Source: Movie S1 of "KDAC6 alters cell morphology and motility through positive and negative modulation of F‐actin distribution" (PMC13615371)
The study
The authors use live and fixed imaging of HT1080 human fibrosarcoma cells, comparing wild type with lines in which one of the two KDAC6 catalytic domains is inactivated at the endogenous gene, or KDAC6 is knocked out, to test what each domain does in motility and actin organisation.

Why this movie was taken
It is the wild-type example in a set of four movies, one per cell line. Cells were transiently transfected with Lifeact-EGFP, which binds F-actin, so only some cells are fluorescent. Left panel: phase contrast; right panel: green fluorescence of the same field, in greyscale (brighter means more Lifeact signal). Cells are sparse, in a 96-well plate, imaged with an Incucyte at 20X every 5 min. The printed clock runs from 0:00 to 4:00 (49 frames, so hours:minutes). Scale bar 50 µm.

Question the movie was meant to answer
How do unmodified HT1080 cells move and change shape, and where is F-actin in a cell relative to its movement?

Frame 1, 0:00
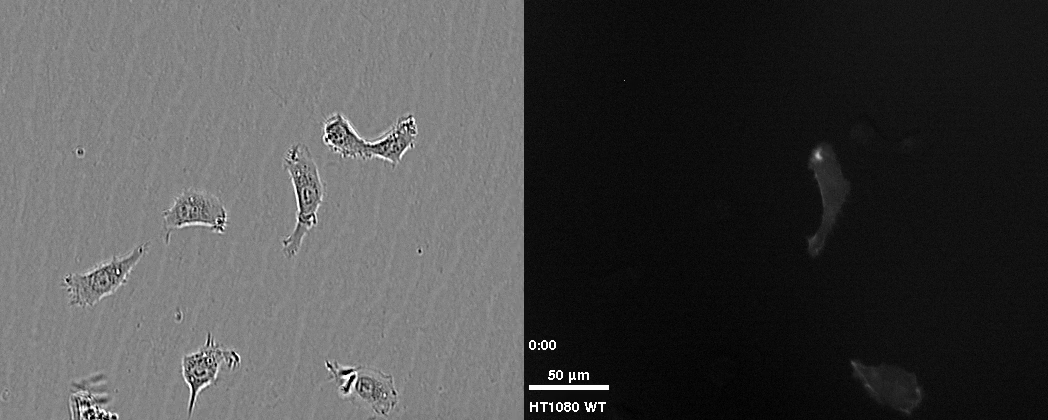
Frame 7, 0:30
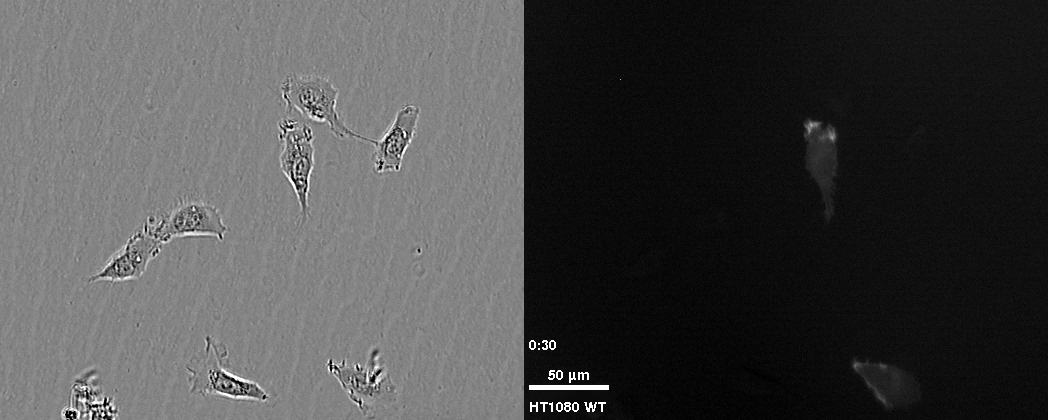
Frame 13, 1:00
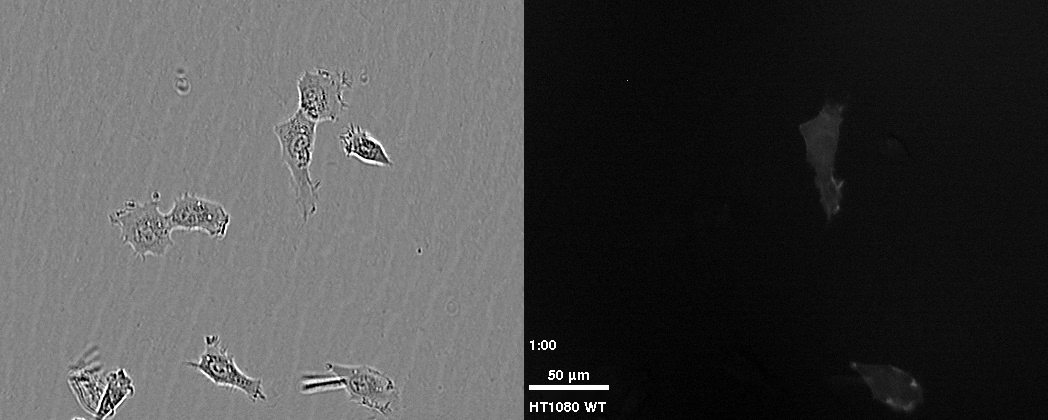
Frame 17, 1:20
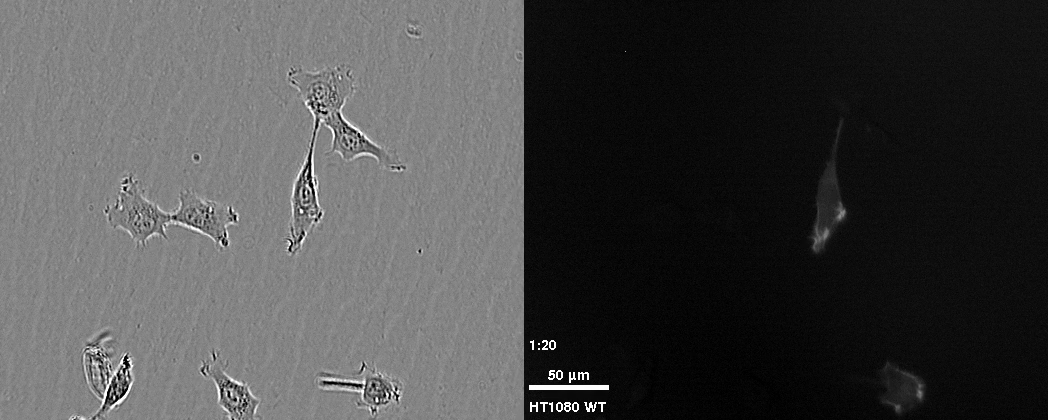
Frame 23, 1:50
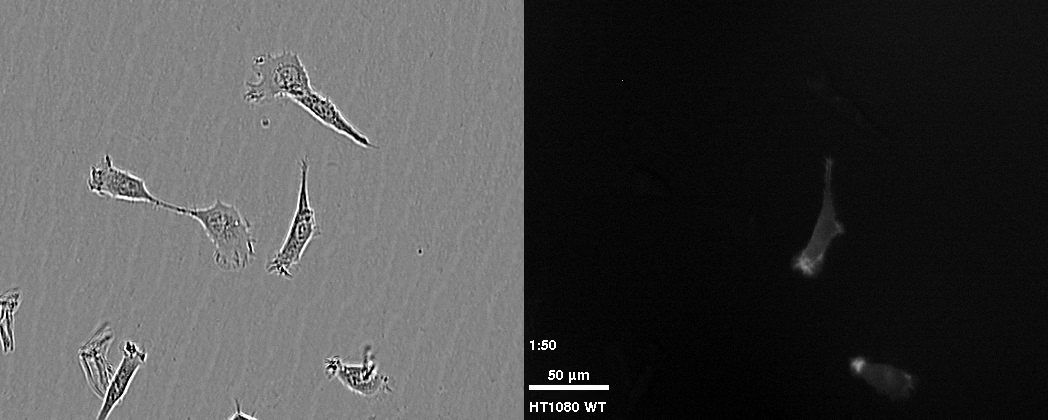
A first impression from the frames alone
The slower Lifeact cell carries one or two stiff needle-like objects that swing through large angles. Frames: straight dark or bright rods, roughly 20-30 µm long, project from this cell in most frames. They stand upright at 0:10-0:20, point downward at 0:40 and sideways at 1:00-1:20. They point up again at 2:10, out as a two-pronged fork at 2:45-2:55, and to the opposite side at 3:20-3:35. They stay with the cell as it drifts, so they are attached or partly engulfed. The notes do not mention them. Inference: the cell may turn this cargo by dorsal actin flow or by its own shape changes. The load, or a frustrated phagocytic response, could help explain why this cell travels poorly and matches F-actin to motion loosely. If so, it is a poor wild-type example. The rods could be crystals, precipitate or plastic shards; their nature is unknown.

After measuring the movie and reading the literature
Debris held and swung by tumour cells
One human fibrosarcoma cell keeps hold of a stiff, forked piece of debris about as long as itself for four hours while the piece swings and tips upright, and in one other movie a drifting piece is seen being caught by a cell that still travels far; what makes the pieces swing was not tested.

What failed or is missing comes first. Whether the cell drives the swinging is not shown. The same debris piece in S2 turned by a median of 21° per 10 min when attached (19 steps) and 12° when free (4 steps), which is not significant (p about 0.14 by hand from the angles). The link between anchor and F-actin holds in one of two cells. No inhibitor, fast imaging or z-stack exists, and Fig. 3 of the paper could not be opened.

What is seen: on one wild-type Lifeact cell a stiff fork of two, at times three, arms is held by one end through frames 1-47. Its root stays a median of 8.7 µm from the cell centroid. Projected length runs from 0 to 28 µm, and it is end-on in 5 of 46 frames, so it tips in three dimensions; direction jumps by more than 60° in 8 of 35 steps and is steady in frames 21-27.

Debris is common in these wells. A second S1 cell holds a bundle, a loose bundle joins it, and all three other movies show a held strip or bundle: at least five cells in four movies, by eye. In S2 a loose piece drifts 68 µm, is caught by a Lifeact cell at frames 10-11, and is kept for over 4 h. I infer an outside origin for the S1 fork too.

Passive swinging remains a serious rival: a hinged rod of this length should turn about 17-19° per 5 min thermally, close to the 22° median. Large jumps and standing up argue against it as the only cause, under assumed thickness and density. In S1 the anchor lies opposite the brightest F-actin (mean cosine -0.51, null -0.06 ± 0.17); in S2 it does not (-0.15, p = 0.25).

The claim that rods explain poor travel is not supported. The rod cell has the shortest path of seven (63 against 100-192 µm), but its net displacement is ordinary and it moved 49 µm in its last 2 h with rods on. One laden 6KO cell covered 192 µm.

The paper's text, legends and supplement do not mention the objects; its motility counts come from separate 10X runs. Nearest known work is cargo carried by Dictyostelium; new here is only the case: a human tumour line and a stiff fork, in one cell. Users of the file should note that phase frame 28 repeats 29.

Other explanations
1. Passive swinging of a tethered piece (thermal, medium flow, or simply dragged by shape changes). For: my estimate for a 27 x 1-2 µm rod hinged at its end is 17-19° rms per 5 min, close to the 22° median; loose pieces drift up to 1.7 µm/min; the free/attached comparison is not significant. Against: jumps over 60°, held directions, and repeated standing, which costs about 13-790 kT for density excesses of 20-300 kg/m3 (thickness and density assumed; a neutrally buoyant piece would escape this argument). Thermal or flow as sole driver: about 30%.
2. Cell-made structure (retraction fibres, filopodia, cell fragment). Against: straight, stiff, foreshortens as one body, little green signal, similar loose pieces in the medium. About 7%. A dead-cell or matrix remnant is not excluded for the softer bundles in S2-S3.
3. Partly engulfed object or intracellular crystal. For: arms overlie the cell in frames 38-40 and 47-49. Against: the fork mostly projects well past the edge. About 10%; needs a z-stack.
4. Optical artefact or another focal plane. Against: follows the cell for 4 h through about 40 µm. Under 2%.
5. Rods cause slow movement and loose F-actin/motion coupling. For: shortest path of 7. Against: S2 carrier and late S1 movement. About 15%; coupling itself not measured.
Material unknown (plastic, crystal, fibre, matrix). Curved strips in S3 argue against a crystal for those pieces.

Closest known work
Nearest: PMC6364505 (opened): Dictyostelium cells pick up and drag beads and WGA-coated agar particles, single cells moving particles up to about five times their own size, by unspecific adhesion. Same: surface-held large cargo carried by one crawling cell. Left as new here: a human tumour cell line, unplanned debris, a stiff fork held by one end that tips upright, 1 cell.
PMC5299216 (opened): beads on the lamellipodium of 3T3 fibroblasts are carried rearward by actin flow. A possible mechanism; differs in scale (1 µm beads) and was not tested here.
PMC12998087 (opened): rat macrophages take up and bend long silver nanowires in phase-contrast time-lapse. Differs: phagocytes, uptake and bending; none seen here.
PMC6549298 (opened in passages): macrophages and asbestos fibres, live. Differs in the same way.
PMC5638882 (abstract only): rotation of endocytic gold nanorods; nanometre scale.
Searches for HT1080 with fibres, mammalian cells carrying microfabricated cargo and debris on migrating cells found nothing closer; they cover titles and abstracts only.

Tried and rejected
Anchor opposite F-actin as a rule: S1 yes, S2 no, 1 of 2. Rod direction against F-actin: S1 -0.27 overall but +0.13 in frames 38-47; S2 +0.08. More turning when attached than free, same piece: 21° against 12°, p about 0.14, not significant (angles). Earlier cross-object comparison (S2 free 7°, S1 attached 22° per 5 min) dropped as evidence because the objects differ. Lifeact coat: no consistent signal. Rods as cause of slow travel: 1 of 7 rank in S1, counterexample in S2. Repeated frames: one phase pair (28 = 29) in S1, none in S2-S4. Not done: blind or second marking, 3D fitting, tracks in S3-S4, matched rod-free 6KO tracks, motion of the laden bottom-left S1 cell, F-actin against motion.

